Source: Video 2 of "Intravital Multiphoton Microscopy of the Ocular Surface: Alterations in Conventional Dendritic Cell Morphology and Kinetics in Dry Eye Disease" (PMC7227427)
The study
The authors image conventional dendritic cells and nerves in the eyes of living, anaesthetised mice, in the naive state and in experimental dry eye disease (DED), and measure the cells' 3D shape, movement and contact with nerves.

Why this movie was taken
It is the DED example for the limbus, to be set beside a naive limbus movie. The mouse is a CD11c-YFP x Thy1-YFP double transgenic female; a title card states 4 weeks of DED, induced by housing in a low-humidity (15%), high-airflow chamber. Yellow is YFP, which labels both CD11c+ dendritic cells and Thy1+ nerves; being the same colour, they are told apart mainly by shape. Blue is second harmonic generation from collagen. After the title card there is one panel, with white arrows added by the authors to mark selected cells. Scans were taken every 30-60 s (exact interval for this movie not given); a clock is printed at lower right and reads 0:30:25 in the last frame. Scale bar 50 µm.

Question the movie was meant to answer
How do the YFP+ dendritic cells in the limbus behave over time in a mouse with DED?

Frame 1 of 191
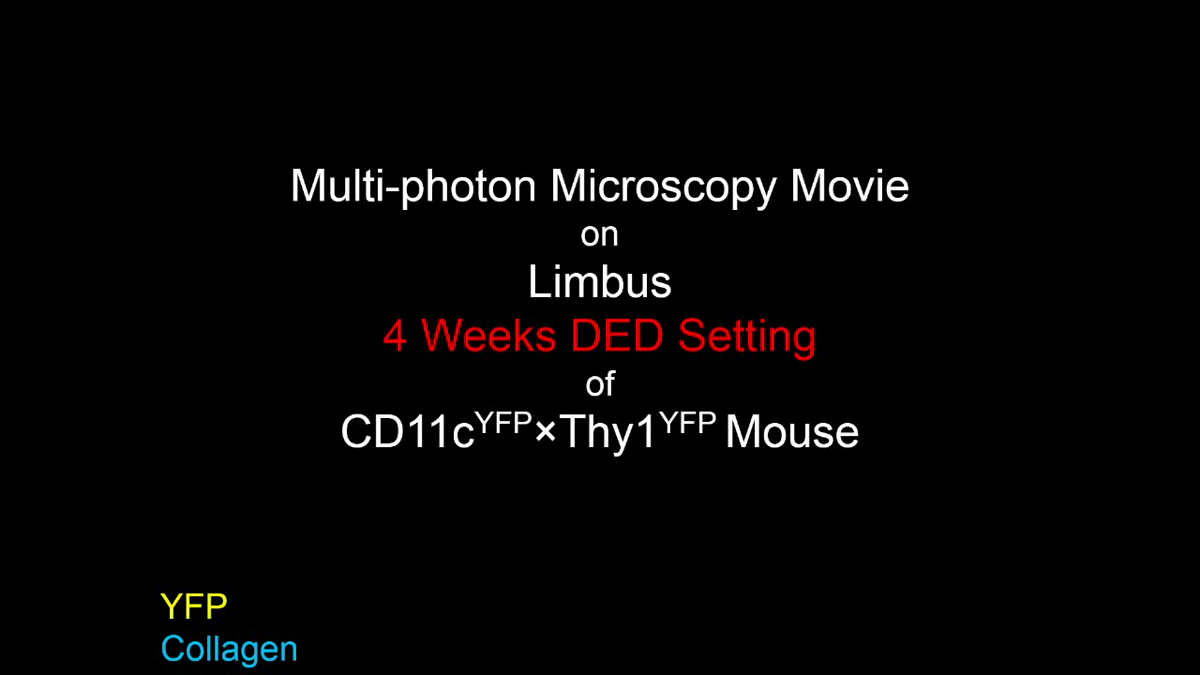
The limbus is the vascularised rim where the clear cornea meets the conjunctiva and sclera, and it is a main gateway for immune cells entering or leaving the cornea. Conventional dendritic cells sit here in and beneath the epithelium, among sensory nerves and above a collagen stroma. In other work, resting dendritic cells largely stay put and sample their surroundings with their dendrites; once activated, they can change shape, crawl through the tissue and, using CCR7, carry antigen through lymphatics to draining nodes, where they prime T cells.

Four weeks of dry, fast-moving air should stress the epithelium through desiccation and a hyperosmolar tear film, which in other dry eye models releases cytokines and chemokines that recruit and activate dendritic cells, and also injures nerves. The movie asks whether limbal dendritic cells then migrate, extend and retract processes, or remain in place, perhaps against nerves. YFP reports both CD11c+ cells and Thy1+ nerves, so a branched body must be told from a long fibre by form and motion, while second harmonic signal from collagen gives a fixed reference.

This frame is only the title card, confirming limbus and 4 weeks of DED; no tissue is visible yet, so the cells' state is still unknown.

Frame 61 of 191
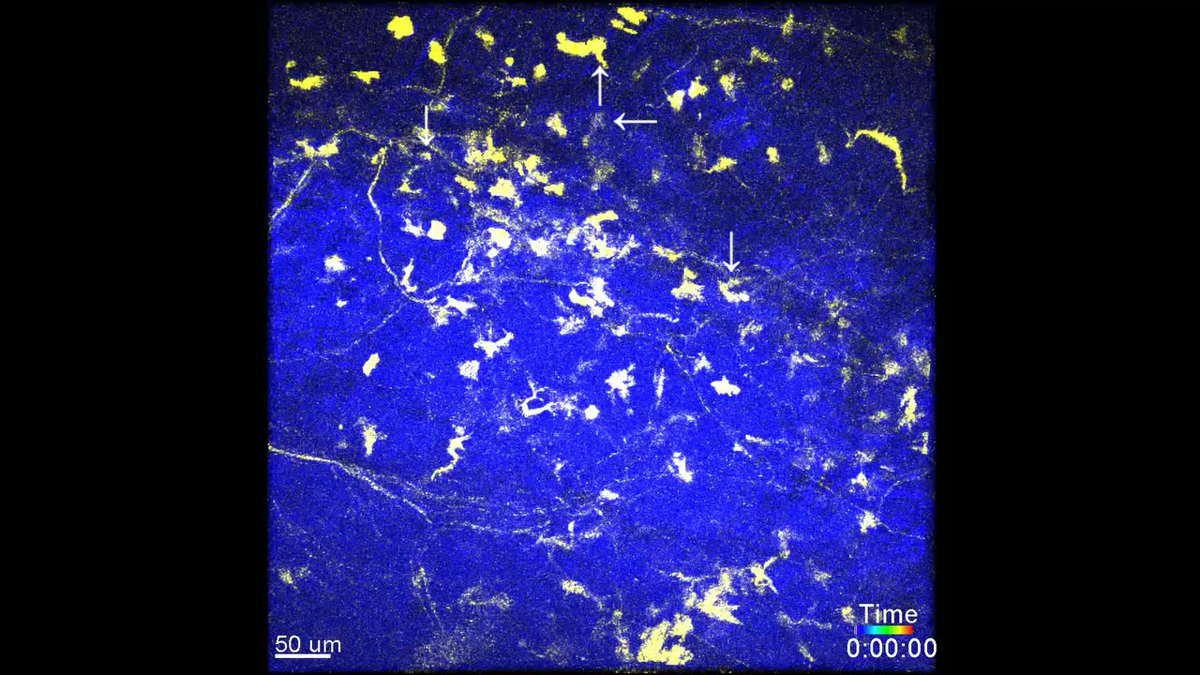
The limbus after 4 weeks of DED holds a dense, mixed population of YFP+ cells at the clock's zero, so this is the baseline for judging movement. Most are probably dendritic cells, with compact bodies roughly 15-25 µm across. Some are rounded with few processes, others carry short, thick dendrites, and a few are drawn out, including one curved cell far longer than its neighbours. This variety could reflect different activation or migration states, but shape alone cannot separate a crawling cell from a settled, sampling one.

Thy1+ nerves run between them as thin, continuous fibres, one bundle fanning into finer branches. Several cells lie on or beside fibres, where neuropeptides could influence them, although overlap in a projected volume would not prove contact. The collagen signal weakens toward one edge, probably where the tissue curves or changes depth.

Cells are crowded in places, but only the naive movie can show whether DED recruited them. The arrowed cells, one very faint, are the ones to follow.

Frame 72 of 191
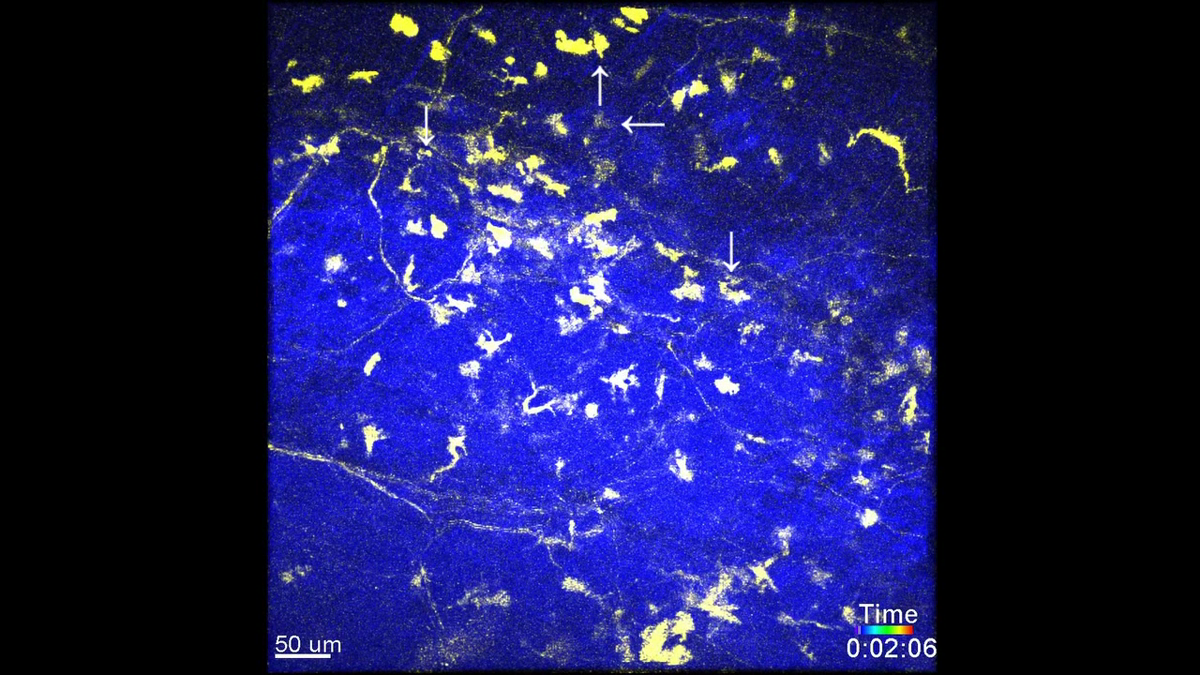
Over the first two minutes, the limbal dendritic cells mostly hold their positions while some reshape their edges, so the early behaviour is local remodelling rather than obvious travel. The upward-arrowed cell, or close pair of cells, gathers one end into a rounder lobe and its short downward projection shrinks. The right-hand arrowed cell rearranges its lobes beside a fibre without leaving its place. Such changes probably reflect actin-driven protrusion and myosin-driven contraction, used for probing surroundings or before a move. The long curved cell keeps its overall form, and the faint arrowed cell shows no clear displacement.

Scans come 42 s apart. Dendritic cells in other tissues often crawl a few micrometres per minute, so two minutes is too short to call these cells sessile.

The nerves keep their layout. Some fine fibres look more continuous, but a small shift in imaged depth would explain that better than growth at this speed.

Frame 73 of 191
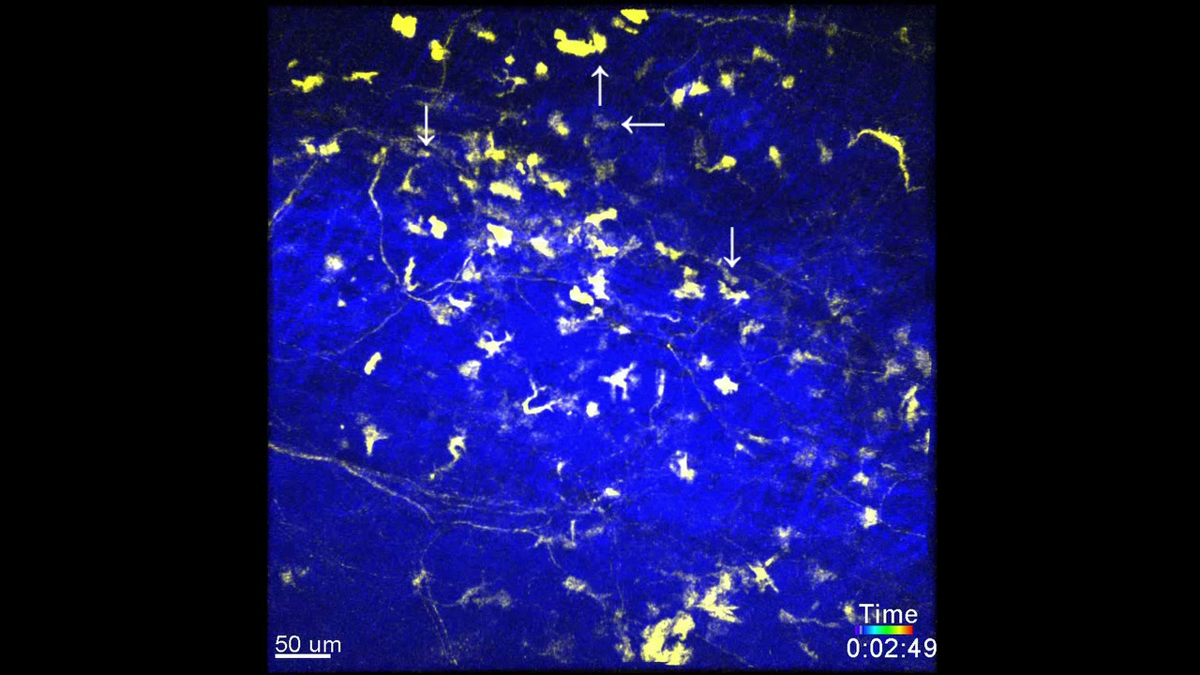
Over these 43 s two or three of the arrowed limbal dendritic cells begin to leave their places, while most neighbours still only remodel. The faint arrowed cell, compact until now, stretches sideways and pushes its leading end about 10 µm ahead of its body, as a cell does when actin-driven protrusion comes before the rest follows. Above the right-hand bright cell, a fainter oblique body now shows with a narrow dark gap beneath it, so it may be a separate cell starting to move off. Under the upward arrow, the rounded lobe is joined to the rest by only a thin bridge, which favours two touching cells, or a cell being pulled apart, over one crescent.

The cell beside the fanning nerve bundle keeps its body and branches while its long trailing process looks thinner, with a bright tip; one scan cannot establish retraction.

More fine nerve fibres become traceable across the whole tissue at once. This scan is less grainy, so clearer detection explains that better than growth. The main nerve branches and the long curved cell hold their positions.

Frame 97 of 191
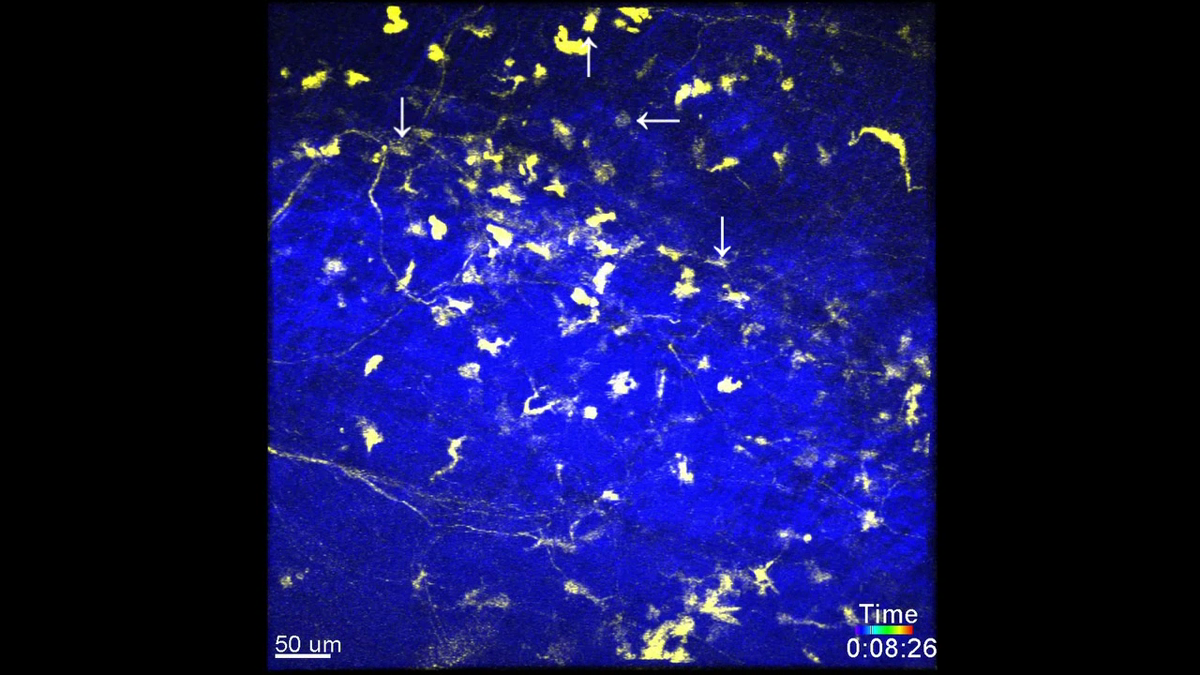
Some limbal dendritic cells are now crawling while most neighbours stay put, so the DED population is mixed in its motility. Over 5.6 min the faint arrowed cell moves roughly 18 µm, first stretching, then drawing its rear in and rounding up. The arrowed cell near the upper end of a curved nerve shifts about 20 µm toward that fibre, so both average 3-4 µm/min. The nerves and the long curved cell hold their positions, so tissue drift cannot explain this. Chemokine-guided actomyosin crawling is plausible, but neither a cue nor nerve contact is shown.

Under the upward arrow the two bodies part by about 5 min; the smaller, as bright as its partner, crawls 15-20 µm to the image border while the other stays, so these were two touching cells. The faint body at the right-hand arrow moves about 16 µm off its bright neighbour, mostly in the first 2 min, and a clear dark gap now separates them, so it is a cell rather than an extending process.

Among stationary cells, one star-shaped cell draws in its arms and rounds up. The cell beside the nerve bundle keeps its trailing process, so the suspected retraction is not supported.

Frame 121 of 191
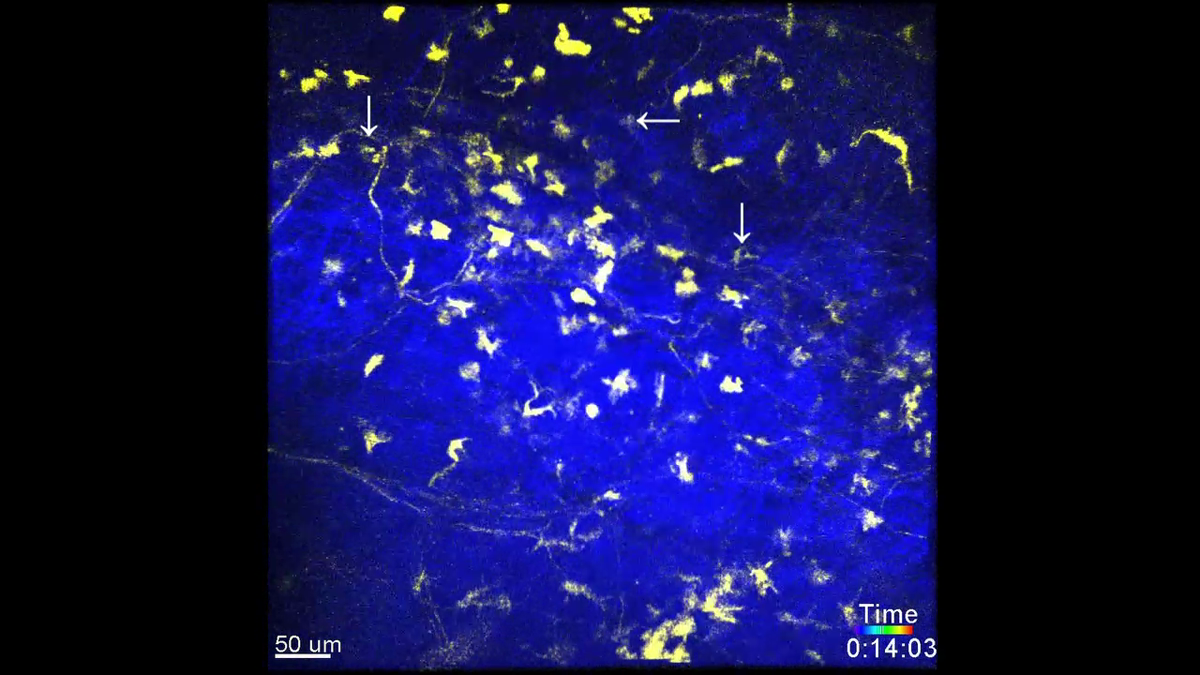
The crawling dendritic cells move in stops and starts, while most of their neighbours remain anchored and only remodel. The arrowed cell near the curved nerve shifts roughly 30 µm, mostly early: it flattens across the fibre's upper end at about 10 min and comes out on the other side. It then slows there, but depth is unresolved and contact remains unproven. The right-hand arrowed cell pauses until about 11 min, then moves roughly 15 µm in 2-3 min, in a new direction. Such bursts probably reflect cycles of protrusion and contraction, possibly as cells squeeze through tight matrix.

The body that left the crescent slides past the nearby image border: a sliver remains at 10:33 and it is gone by 11:15, while its partner stays. A second bright cell near the same border also moves outward, its trailing edge shifting about 10 µm between 11:15 and 14:03, so crawling is not confined to faint cells. The faint arrowed cell nearly halts, creeping perhaps 5 µm.

The nerve bundle dims alongside nearby collagen and cells, so poorer imaging there, such as a change in depth, is likelier than nerve loss.

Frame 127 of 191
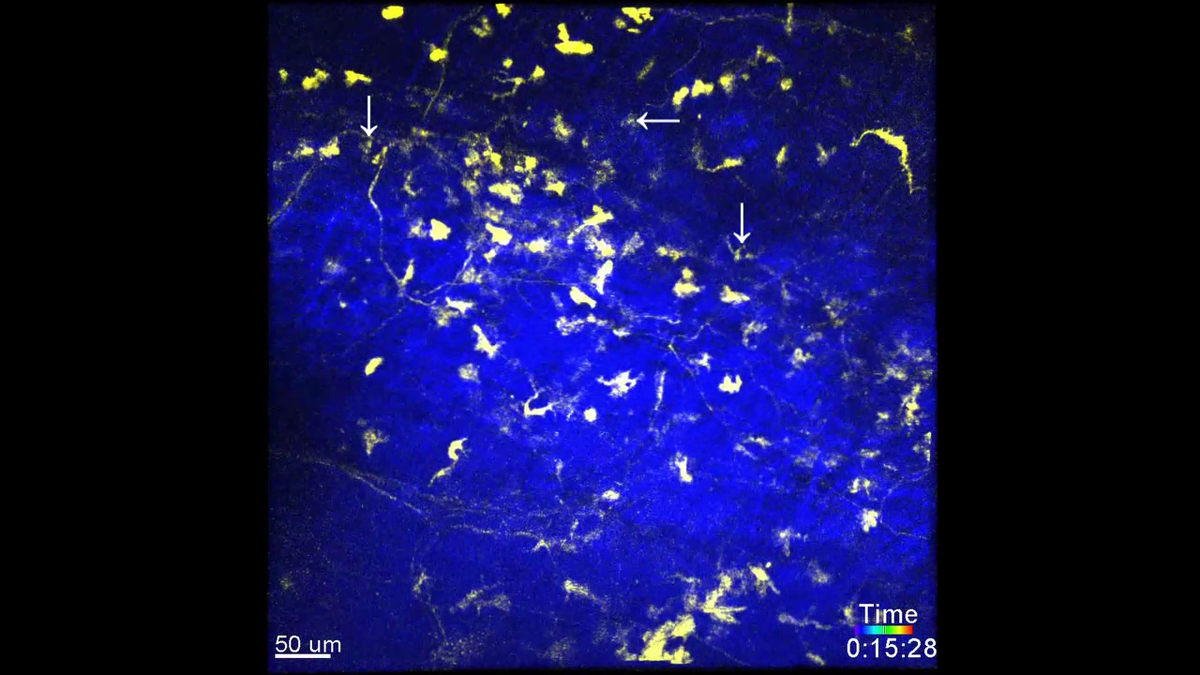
The arrowed dendritic cells make no net advance over these 85 s, and the limbal network is mainly reshaping in place. The faint arrowed cell stays halted, and the cell at the curved nerve's upper end makes no further clear advance. The right-hand cell keeps its body where its burst left it but sends out a new arm, giving a Y-like form; the arm reaches roughly 15 µm from the body, on the side away from the bright neighbour below. That could be a new leading process or only probing. A lull this brief cannot show that a cell has settled, or that the nerve holds it there.

Anchored neighbours also change at their edges. In the collagen-rich area the hook-shaped cell, which has had this form since the start, keeps its upright process and curved side branch, both thin and weak now. A star-shaped cell nearby draws out into a narrower body. Both keep their places, so this is probably actin-driven probing without net travel.

A few fine fibres sharpen centrally while a fibre and a cell near one border fade with the collagen, again favouring a small depth shift over nerve growth or loss.

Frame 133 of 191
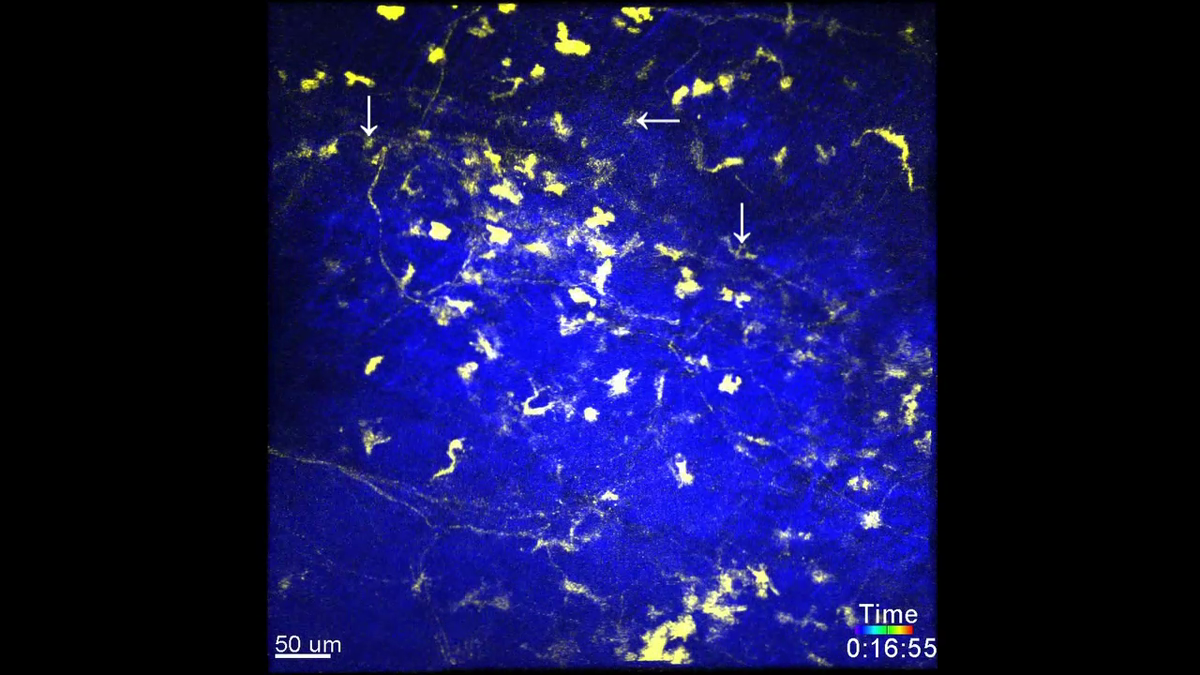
The dendritic cells extend the lull by another 87 s: the bodies of the three arrowed cells hold position, while several anchored neighbours keep remodelling. The right-hand arrowed cell keeps the arm it sent out and lengthens it a little, so this extension has lasted more than a minute rather than flickering. In the collagen-rich area, the hook-shaped cell's thin side branch brightens and is still traceable at the next, noisier scan, so it is a stable dendrite rather than a brief extension. The nearby star-shaped cell pulls its arms in around a compact body. Below the right-hand arrowed cell, a neighbour changes from one broad body into two lobes, perhaps redistributing cytoplasm, although two touching cells are possible. Some limbal cells therefore hold their processes while others reshape within a minute, as actin-driven probing without commitment to travel would allow.

The nerve bundle that dimmed earlier is distinct again along the same path, which supports a change in imaging rather than nerve loss. Other fibres fade at the same time, so their weakening is probably not damage either. The long curved cell still shows no net movement.

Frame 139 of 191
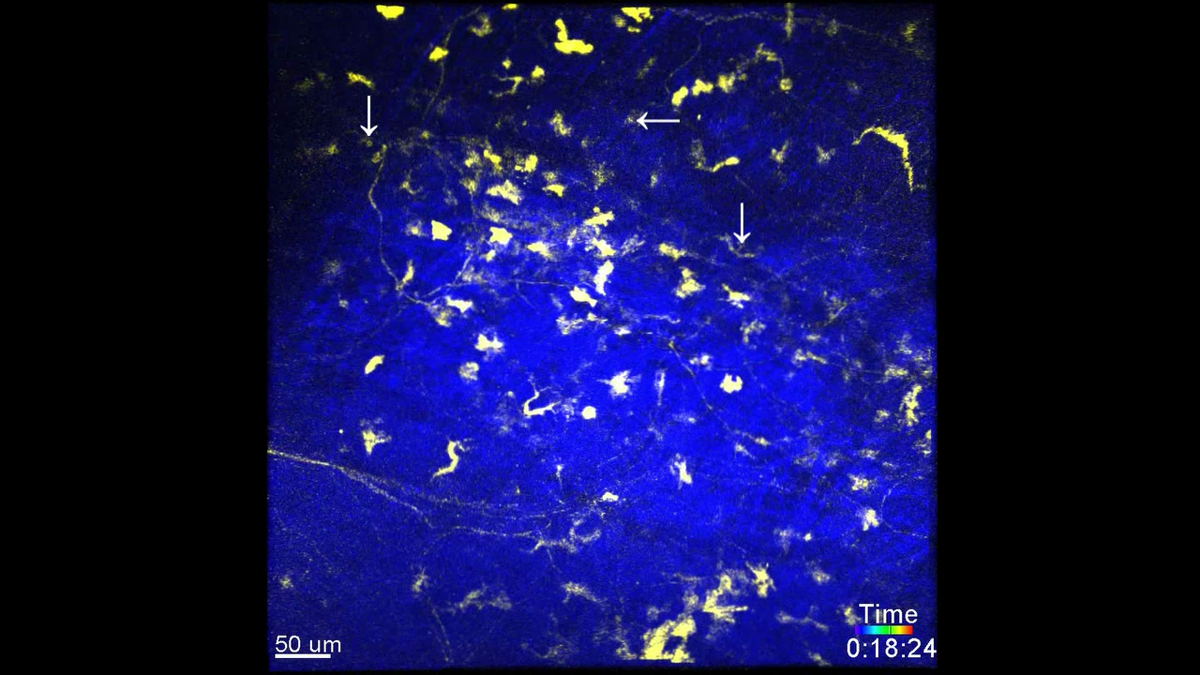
The dendritic cells continue their lull for another 89 s without clear crawling, while anchored neighbours keep changing shape. The right-hand arrowed cell's Y-like form flattens into a shallow curve as its bulk shifts roughly 6 µm into the arm it extended earlier; the far end of the cell stays where it was, so it is redistributing rather than advancing. Below it, the two-lobed neighbour is drawn together into one body with short arms, which favours one cell shifting its cytoplasm over two touching cells. Beside the collagen-rich area, an obliquely stretched cell first becomes compact with stubby lobes, then broadens sideways around the same centre. The hook-shaped cell keeps its thin upright process and side branch, so stable dendrites coexist with quick reversals in neighbours. Those reversals probably reflect actin-driven probing by cells still attached to their surroundings.

The arrowed cell at the curved nerve and several cells nearby dim with the local collagen, while the nerve bundle and a central fibre sharpen; depth shift or local shading explains this better than cell departure or nerve growth.

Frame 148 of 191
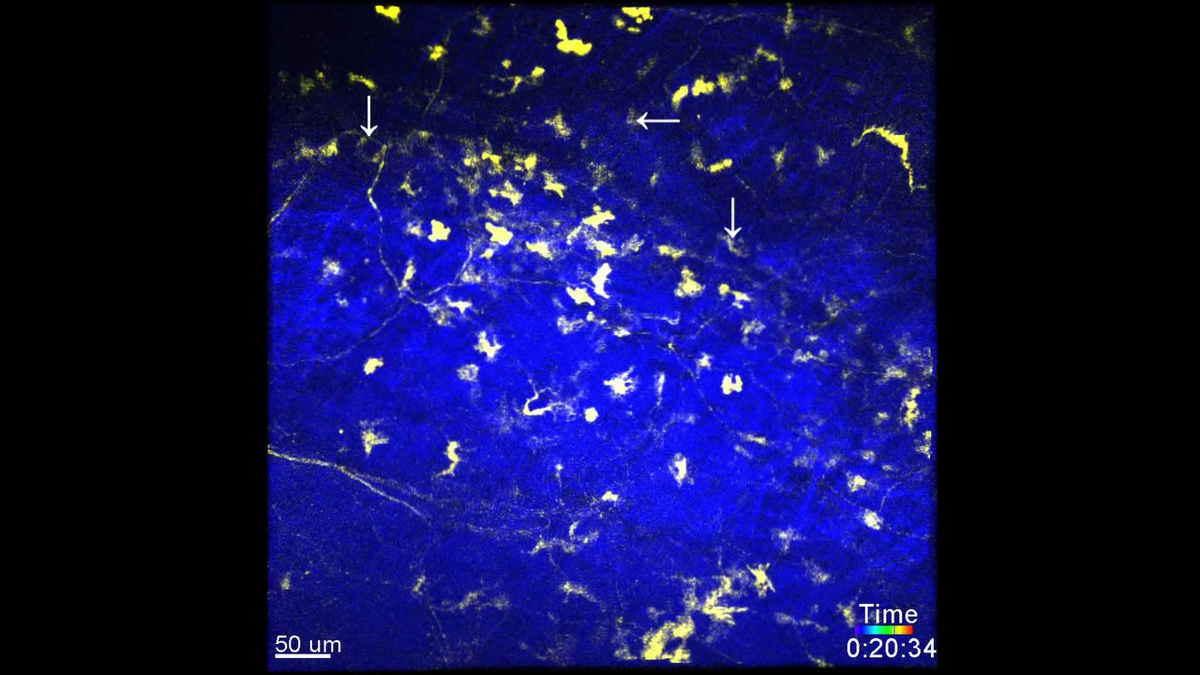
The lull begins to end for one dendritic cell: the right-hand arrowed cell holds its shallow curve until 19:51, then by 20:34 draws in its trailing arm and gathers into a more compact, upright form. Its centre shifts only about 3 µm, but the cell now lies mainly where its arm was extended some four minutes earlier. Extending a process, moving the bulk into it and then pulling in the rear is how crawling cells usually advance, so the apparent stall probably included a slow step. The other two arrowed cells make no clear progress.

Anchored neighbours keep remodelling. The cell below the right-hand arrow again divides into a small round lobe and a larger one, so my preference for a single cell is weakened and two touching cells are possible again. In the collagen-rich area, one rounded cell deepens the notch between its two lobes, while a cell in the crowded cluster extends an oblique process without leaving. Both probably reflect local actomyosin activity.

The curved nerve and its side branch brighten along unchanged paths as nearby collagen returns, and another fibre appears at the tissue border while the nerve bundle's far branches fade. Shifting imaged depth explains this better than nerve growth or loss.

